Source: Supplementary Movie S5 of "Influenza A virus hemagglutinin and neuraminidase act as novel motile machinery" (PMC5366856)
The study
The authors label purified influenza A virus with a fluorescent dye, place it on receptor-coated glass or on red blood cells, and track single particles to ask what the viral surface proteins hemagglutinin (HA, binds sialic acid receptors) and neuraminidase (NA, cleaves sialic acid) do there.

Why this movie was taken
It is one of a set comparing wild-type and NA mutant viruses. This one shows PR8 (H1N1) virus with the NA mutation R278K, an arginine-to-lysine change in the catalytic site. There are no cells: the glass is coated with fetuin (a sialoglycoprotein used as receptor, 10%) mixed with albumin. The methods describe labelling virus with R18, a lipophilic dye; bright spots are labelled virus. TIRF microscopy shows only what is close to the glass. Single greyscale panel. Images were usually taken every second for 15 min; the exact interval and length of this clip are not stated. Playback is 50× speed. Scale bar 1 µm.

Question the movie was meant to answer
How do the positions of individual mutant virus particles on the coated glass behave over time?

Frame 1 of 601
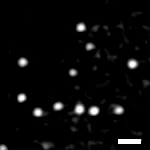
Influenza particles are sitting on an artificial receptor surface, most likely held by many weak bonds at once. Each particle carries hundreds of HA spikes, and a single HA grips sialic acid so weakly that stable attachment needs several contacts with the fetuin sugars; the albumin dilutes the receptors and should limit nonspecific sticking. NA works against this grip by cutting off sialic acid. In a wild-type virus, HA bonds that break and re-form beside receptors cleared by NA could let a particle shift position without detaching. R278K alters an arginine in the catalytic site, where arginines normally hold the sugar's carboxylate, so cleavage is probably weakened while HA binding should be intact. With no cell, cytoskeleton or motor proteins present, any displacement must come from the virus–receptor contacts, thermal motion or flow.

At the start, about a dozen R18-labelled particles, one cut by the field edge, lie close enough to the glass for TIRF to light them. Most are compact and well separated, as expected for bound particles, but one frame cannot show whether they are fixed. Each spot is about 0.4 µm wide, blurred by diffraction beyond a typical 0.1 µm virion, so brighter or elongated spots could be larger particles or small clusters.

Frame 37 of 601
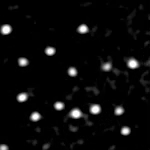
Mutant particles are still landing on the fetuin, so R278K HA, as expected, still captures receptor. Two new particles settle in the upper left part of the field early on, and a third appears near the lower right by the end. Another is visible only briefly, beside one of the upper-left newcomers; it edges away from it and then disappears, perhaps because it made too few HA contacts to hold.

Most bound particles keep their places, consistent with many HA bonds rarely letting go together. Two in the lower row are looser, with a steady particle between them: the leftmost shifts about 0.25 µm, then jumps about 0.35 µm back past its starting point, while the other creeps about 0.25 µm, as if some contacts break and re-form locally. The dim upper particle stays put, then makes two abrupt hops of about 0.6 µm with a pause between. Each time a similarly dim spot is present at the next site in the very next sample, so one loosely held virion changing footprint is likelier than detachment followed by a separate landing. This mobility may reflect residual NA activity or spontaneous HA unbinding, which these frames cannot separate.

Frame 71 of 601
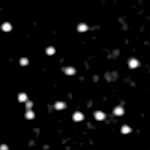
Mutant particles shift in short, independent displacements while most neighbours stay anchored, as expected if a few HA contacts release and re-form nearby. In the lower row, a particle that had been steady creeps about 0.3 µm in the first half of the interval, then settles; the earlier creeper beside it wanders less than 0.2 µm. The leftmost lower-row particle, quiet since its earlier jump, moves about 0.2 µm in one step and holds its new place, so attachment can loosen, hold and loosen again. The central particle jitters, dims briefly and re-brightens slightly displaced, perhaps as it rocked away from the glass on fewer bonds. These moves point in different directions, which argues against flow or stage drift.

The dimmest particle, on the right, vanishes late, just as a spot shows for a moment at the right edge about 1.8 µm away and is gone again. It probably let go, and the brief spot may be the same virion touching down before it left. A faint new spot also appears between the two lower-left particles, probably another landing. Residual NA cleavage and spontaneous HA unbinding both remain possible causes.

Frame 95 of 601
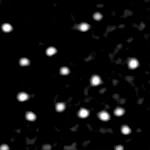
Mutant particles keep capturing receptor and moving by stop-and-go, as expected if bound HA clusters rearrange only occasionally. Three particles land: one beside the upper particle early, a bright one right of centre later, and one at the lower edge by the end. The upper arrival dims without moving much, perhaps tilting away from the glass. The faint particle between the two lower-left ones disappears near the end while its neighbours stay put. Its sudden loss fits release of its last HA bonds better than gradual bleaching.

The two loose lower-row particles remain the movers. One steps about 0.15 µm, pauses, then shifts again; the other creeps, then steps, ending about 0.2 µm away. The central particle holds still, then slides about 0.2 µm, dimming on the way and partly recovering, which supports a temporarily looser grip. Most others remain anchored, so drift is unlikely. Without a wild-type or NA-inhibited comparison, residual cleavage and spontaneous unbinding remain indistinguishable.

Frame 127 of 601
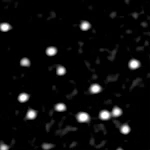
Two outcomes of weak multivalent binding appear: one virion is lost and others shift their grip. The upper arrival that had already dimmed disappears early, which fits the earlier idea that it was loosely held and favours detachment, though bleaching is possible. No clear landing replaces it.

The particle left of centre dims as it hops about 0.35 µm, then brightens and drifts most of the way back, ending about 0.15 µm to one side. It probably swung on a few remaining HA bonds before re-attaching. Recrossing much the same ground suggests usable sialic acid remains there; efficient receptor cleavage would tend to discourage returns.

The bright particle right of centre creeps, steps suddenly midway, then holds, about 0.3 µm away overall. A lower-row particle shifts about 0.15 µm at a similar time, but its adjacent neighbour barely moves, so shared drift is unlikely. Farther along that row, another steps about 0.1 µm toward this neighbour. Spontaneous turnover of single HA bonds could give small shifts, but other work found multivalent binding virtually irreversible without NA activity [PMC6107293], so the loss and the larger moves may need some residual cleavage.

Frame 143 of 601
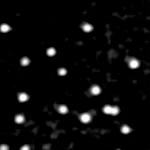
The R278K virions stay bound but still exchange contacts, and one makes the largest move of the interval. The lower of the two lower-left particles holds still, abruptly shifts about 0.5 µm outward, then creeps about 0.1 µm and settles. That is several widths of a typical virion, so it did more than pivot on its old footprint: either several quick HA exchanges, or near-complete release with immediate recapture. A separate landing is less likely but possible.

In the lower-row pair, one particle moves about 0.2 µm toward its neighbour in two late steps, while the neighbour shifts about 0.1 µm. Their spots now overlap, but their centres remain about 0.3 µm apart, so the envelopes need not touch.

A new particle reaches the lower edge late, having landed or moved in from outside. Several others barely move, which argues against drift. Fast jumps separated by long holds fit multivalent HA binding, but do not reveal whether residual NA cleavage helps.

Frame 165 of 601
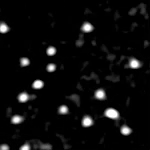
The particle left of centre loosens again, and this time it moves to a new footprint instead of returning. It shifts about 0.65 µm early, is dim where it first reappears, brightens back to its former level, then stays within about 0.15 µm. Several virion widths is too far for a pivot on old HA bonds, so it probably exchanged many contacts quickly, or let go and was recaptured nearby. The site empties and the new one fills between successive samples at matching brightness, so a detachment plus a separate landing is less likely.

R278K HA still captures receptor: a bright particle lands near the lower-left pair at the very end. The particle right of centre creeps, pauses, then steps late, about 0.25 µm in all, and a lower-row particle drops about 0.2 µm at the same time. The lower-row particle beside it holds still, which argues against drift. The overlapping pair also shifts and reorients, so contacts there keep rearranging. Residual NA cleavage and spontaneous HA unbinding remain indistinguishable.

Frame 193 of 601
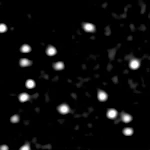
R278K virions are still exchanging contacts, and the overlapping lower-row pair now comes apart. They draw closer, elongate again, then resolve into two spots about 0.6 µm apart in the last step. This supports the earlier reading of separate virions, each with its own HA footprint, rather than a fused cluster.

Mutant HA keeps capturing receptor, with different outcomes. One particle beside the upper one stays only briefly, probably on too few bonds. Another lands midway in the upper left and creeps about 0.35 µm before slowing, as if it is still building contacts. The bright particle near the lower-left pair, recently landed, moves about 0.3 µm in one quick shift, then largely holds.

A long-bound lower-row particle disappears abruptly, so even lasting attachment can fail; detachment seems likelier than bleaching. The lower of the two stacked particles left of centre stays near one place, then shifts about 0.3 µm late while its upper neighbour stays anchored, again arguing against drift. The frames do not report cleavage, but loss of a long-held virion is the kind of event that weak residual NA activity would help.

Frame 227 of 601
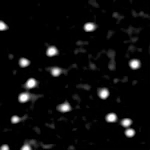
One R278K virion now rolls or re-steps in a small loop beside its neighbour, as expected if its HA contacts turn over without a preferred direction. The lower of the two stacked particles left of centre shifts about 0.2 µm, then about 0.3 µm sideways, nearly holds, and finally moves about 0.35 µm away in one step, dimming as it does. It ends only about 0.3 µm from its start, and its upper neighbour hardly moves. The path was sampled in short steps, the spot never went missing and it regained the same brightness, which favours one bound virion over detachment plus a new landing.

An upper-left particle dims and disappears at the start, which suggests detachment, and no landing clearly replaces it.

The separated lower-row pair loosens at different times: one steps about 0.15 µm early, its neighbour by a similar amount late. Particles at the right and top stay nearly fixed, so drift is unlikely. Looping fits HA contacts that exchange in no set order; whether weak NA cleavage frees them is not shown.

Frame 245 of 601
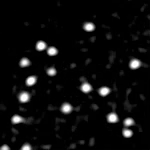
R278K HA keeps capturing receptor, and two new virions lock in almost at once. One lands midway through the interval, left of the particle right of centre; the other lands late, beside the upper of the two stacked particles. Neither creeps measurably afterward, unlike the earlier arrival that slowed gradually, so they probably formed enough HA contacts on first touch.

The long-bound particle at the left edge vanishes abruptly, in the same short step that the equally bright second newcomer appears about 1.9 µm away. Release and recapture of one virion is possible. The lost particle already lay at the field border, so it could instead have slipped just out of view, leaving the landing as an independent event.

Among bound particles, motion is modest. The lower stacked virion, still dim, shifts about 0.15 µm early and then holds, a pause in its looping. The lower-right pair shifts about 0.1 µm in opposite directions, which argues against drift. New landings show that usable sialic acid remains, but do not exclude weak residual NA cleavage.

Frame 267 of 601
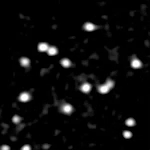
R278K virions lose their hold abruptly and one changes site, as expected when the last few HA bonds fail together. One lower-row particle disappears early. Late on, the lower stacked virion, after wandering about 0.15 µm and back, jumps about 0.8 µm to a site right of its neighbour. Its old site empties as the new one fills, and the spot is equally bright before and after, so brief release and recapture of one virion is the likeliest reading.

A dimmer newcomer appears against the particle right of centre at the same moment, showing that receptor capture continues. The virion above the bright lower-left particle is still in place then and is gone just after, so it cannot be that newcomer; detachment fits this loss and the earlier one better than bleaching.

The recent arrival beside the upper stacked particle creeps just under 0.1 µm toward it, so it was less firmly locked than I suggested. In the lower-right pair, one dims, shifts slightly and re-brightens, probably loosening and re-gripping. Steady neighbours argue against drift; residual NA cleavage remains untested.

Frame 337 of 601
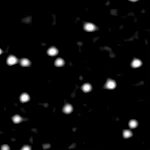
R278K virions keep capturing receptor, but several new attachments are unstable, as expected when only a few HA bonds have formed. A third particle lands beside the upper virion of the lower-right pair, shows for a short spell, then disappears, while the pair stays bound. The dim newcomer right of centre merges into its brighter neighbour's spot. A dim particle then appears about 0.6 µm away on the other side, approaches slightly and is lost as a distinct spot, so it may have detached or overlapped its neighbour.

The virion to the right of the remaining stacked one still walks: about 0.25 µm toward it, about 0.3 µm away while dim, a long hold, then about 0.3 µm back. Such restlessness, at an unchanged brightness, supports its being the earlier looping virion.

In the last step the stacked virion's left companion vanishes and an equally bright particle appears about 1.4 µm away, which suggests release and recapture, though coincidence is possible. Many neighbours stay fixed, arguing against drift; residual NA cleavage remains unresolved.

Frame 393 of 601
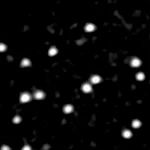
R278K virions still combine long holds with abrupt moves, as expected when many weak HA bonds turn over. The long-bound virion right of centre holds, then jumps about 0.65 µm and settles beside the central one, which hardly moves. For one sample both the old and the new site are faintly lit, as if it crossed within a single exposure, and then nothing remains at the old site, so the dim newcomer that merged there had left or moved with it. Several virion widths that fast suggests brief release and recapture, though fast stepping is possible.

The restless stacked virion vanishes without first fading, and in the next sample one of the same brightness appears about 1.8 µm away, so it may have been recaptured there rather than lost. The newcomer shifts about 0.25 µm and settles beside its neighbour, apparently building contacts.

Other attachments fail: an upper-right arrival dims and goes, and the bright recent arrival at left vanishes last. At the right edge one virion appears, moves inward, disappears and is followed by another nearby; rebinding is possible. Steady neighbours argue against drift, while residual NA cleavage remains unresolved.

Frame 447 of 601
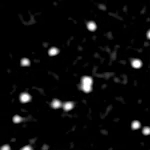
R278K virions are mostly rearranging by local re-gripping, with a few longer relocations probably caused by release and recapture. The virion that recently joined the central one moves around it: it holds, steps about 0.3 µm, creeps partway back, then shifts until their spots overlap. The central virion stays fixed, as if each rests on its own HA footprint.

The right member of the lower-left pair disappears as a virion appears about 0.8 µm away beside another and creeps about 0.1 µm. Later, the lower virion of the lower-right pair vanishes as one appears about 0.9 µm away, on its neighbour's far side. In both cases the lost and gained virions settle at closely matched brightness, and repeated matched losses and gains favour nearby recapture over coincidence, though identities are not certain.

A virion at the right edge is lost early and one at the left edge probably slips out of view; a new one binds higher on the right. A lower-left arrival holds briefly and goes, then a dim one appears nearby and also fails, suggesting few bonds. Several virions barely move, arguing against drift; residual NA cleavage remains unresolved.

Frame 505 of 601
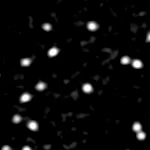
R278K virions arrive about as often as they leave, so receptor capture has not visibly run down. The bound number ends almost where it began, suggesting that usable sialic acid persists.

The left member of the pair below the centre goes first, as one of matching brightness appears about 1.2 µm away. One of the overlapping central virions then disappears abruptly while its partner stays, so close packing does not secure attachment. A dim upper-left visitor, after two small steps, vanishes as an equally dim one appears about 1.3 µm away. These near, like-for-like replacements fit release and recapture. The remaining member of the lower pair vanishes late just as another lands about 3 µm away on the right; over that gap, coincidence is at least as likely.

Mobility varies. The lower virion of the lower-right pair steps about 0.25 µm around its steadier neighbour, then mostly holds; a lower-left arrival creeps a similar distance, and another stays put before shifting abruptly. Two lower-edge visitors are lost quickly, probably held by few HA bonds. Several virions remain fixed, so drift is unlikely; weak residual NA activity could help bonds let go, but these frames do not test it.

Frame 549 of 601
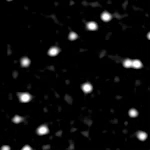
R278K virions again turn over and re-grip without a net loss of binding, as expected if HA bonds fail and re-form while usable receptor remains. The upper virion of the lower-right pair holds, then jumps about 0.4 µm away and later shifts sideways. Its neighbour briefly dims but regains its brightness in place, suggesting a temporary tilt from the glass.

The bright lower-left virion moves about 0.5 µm, mainly in two shifts separated by slow creep, while the dimmer one beside it stays put. The upper-left virion vanishes in the same step that two appear on either side of the upper anchored virion. The dimmer of these is equally bright and about 1.3 µm away, so it may be the same virion recaptured; the brighter is probably a separate landing. A little later, the restless virion near the lower-left group creeps toward its neighbour and is lost with no replacement in view.

An upper-left visitor leaves quickly, as one appears about 1.1 µm away near the top edge; that arrival holds, then disappears completely, either detaching or moving out of the field. The central virion stays fixed, arguing against drift. Whether residual NA cleavage frees these virions is not shown.

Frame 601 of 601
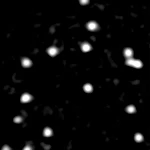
R278K virions end as they began: HA holds most for long spells, while a minority let go, bind or re-grip. The two loosely held companions of the upper anchored virion are lost early, the brighter first. The dimmer then goes just as an equally dim one appears about 1.3 µm away, probably by recapture, and that virion works about 0.3 µm toward the field edge. Another virion later binds below the anchored one and holds, showing usable receptor remains.

The right-edge virion stays put, shifts about 0.35 µm in one step, then disappears just as one of the same brightness appears about 0.95 µm away beside the overlapping pair, so loosening probably preceded release and recapture, though a new landing fits too. The lower-right pair shifts about 0.15 µm early; the bright lower-left virion only moves later, in two steps. The central virion stays fixed, arguing against drift.

Across the sampled frames, no virion made a sustained directed run. Stop-and-go motion would fit weak cleavage, but this movie alone cannot assign it to NA.

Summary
Influenza virions hold to sialic acid on fetuin through many weak HA bonds. A virion stays while enough bonds persist, shifts when some fail and re-form nearby, and leaves when all fail together. R278K probably weakens NA cleavage but leaves this HA grip working.

Twelve virions were bound at frame 1 and 15–17 in most later frames checked, so usable receptor persisted. Five of the first twelve stayed throughout.

Others held and then stepped 0.1–0.4 µm, or hopped. About 50 sites emptied; 22 times a site within 2 µm filled in the next sample, where chance predicts about two. Paired virions usually matched in brightness, so many apparent losses and landings are probably one virion relocating by 0.35–1.9 µm. Linked this way, the virion left of centre can be followed from frame 1 to 539, never more than about 1.8 µm from its start.

Anchored virions share a slow creep of about 0.15 µm, probably stage drift. It is too small and slow to explain the jumps.

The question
Most mutant virions stay near one position for long periods. A minority make short, irregular moves, hop, detach or land. Frames 1, 127, 227, 393 and 601 show the same anchored virions near their original sites. Intervals ending at 143, 227, 267 and 393 show stepping, a small loop and longer jumps. I saw no sustained directed run.

The movie does not itself show NA's role. In the study's other movies, wild-type PR8 hops similarly, roughly three times as often per virion; NA R103K virions stay within about 0.2 µm with no hops, and Aichi2 with the NA inhibitor zanamivir stays within about 0.1 µm. Other work found multivalent binding virtually irreversible without NA activity [PMC6107293]. Residual cleavage in R278K is therefore the likelier source of its mobility, though these are single small fields and the exact frame intervals are not stated.

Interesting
1. Newcomers often settle beside bound virions, forming close pairs at frame 393 and a group of three at 601. This could reflect receptor-rich patches or virion–virion contact. Confidence is low to moderate. Compare landings with randomised positions, and map labelled fetuin.

2. Stable and restless virions coexist on the same glass. They may differ in size, HA number, residual NA or local receptor density. I am confident of the difference but not its cause. Tracking followed by electron microscopy and HA/NA labelling could test this; adding an NA inhibitor to R278K would show whether residual cleavage drives the hops.

3. Two virions exceed the shared creep in the same direction: the upper one by about 0.3 µm over the movie, and a lower-row one similarly by frame 393. Weak flow or slow biased stepping could explain this, but two virions are little evidence. Fixed fiducial beads, reversed flow and NA inhibition would separate these possibilities.

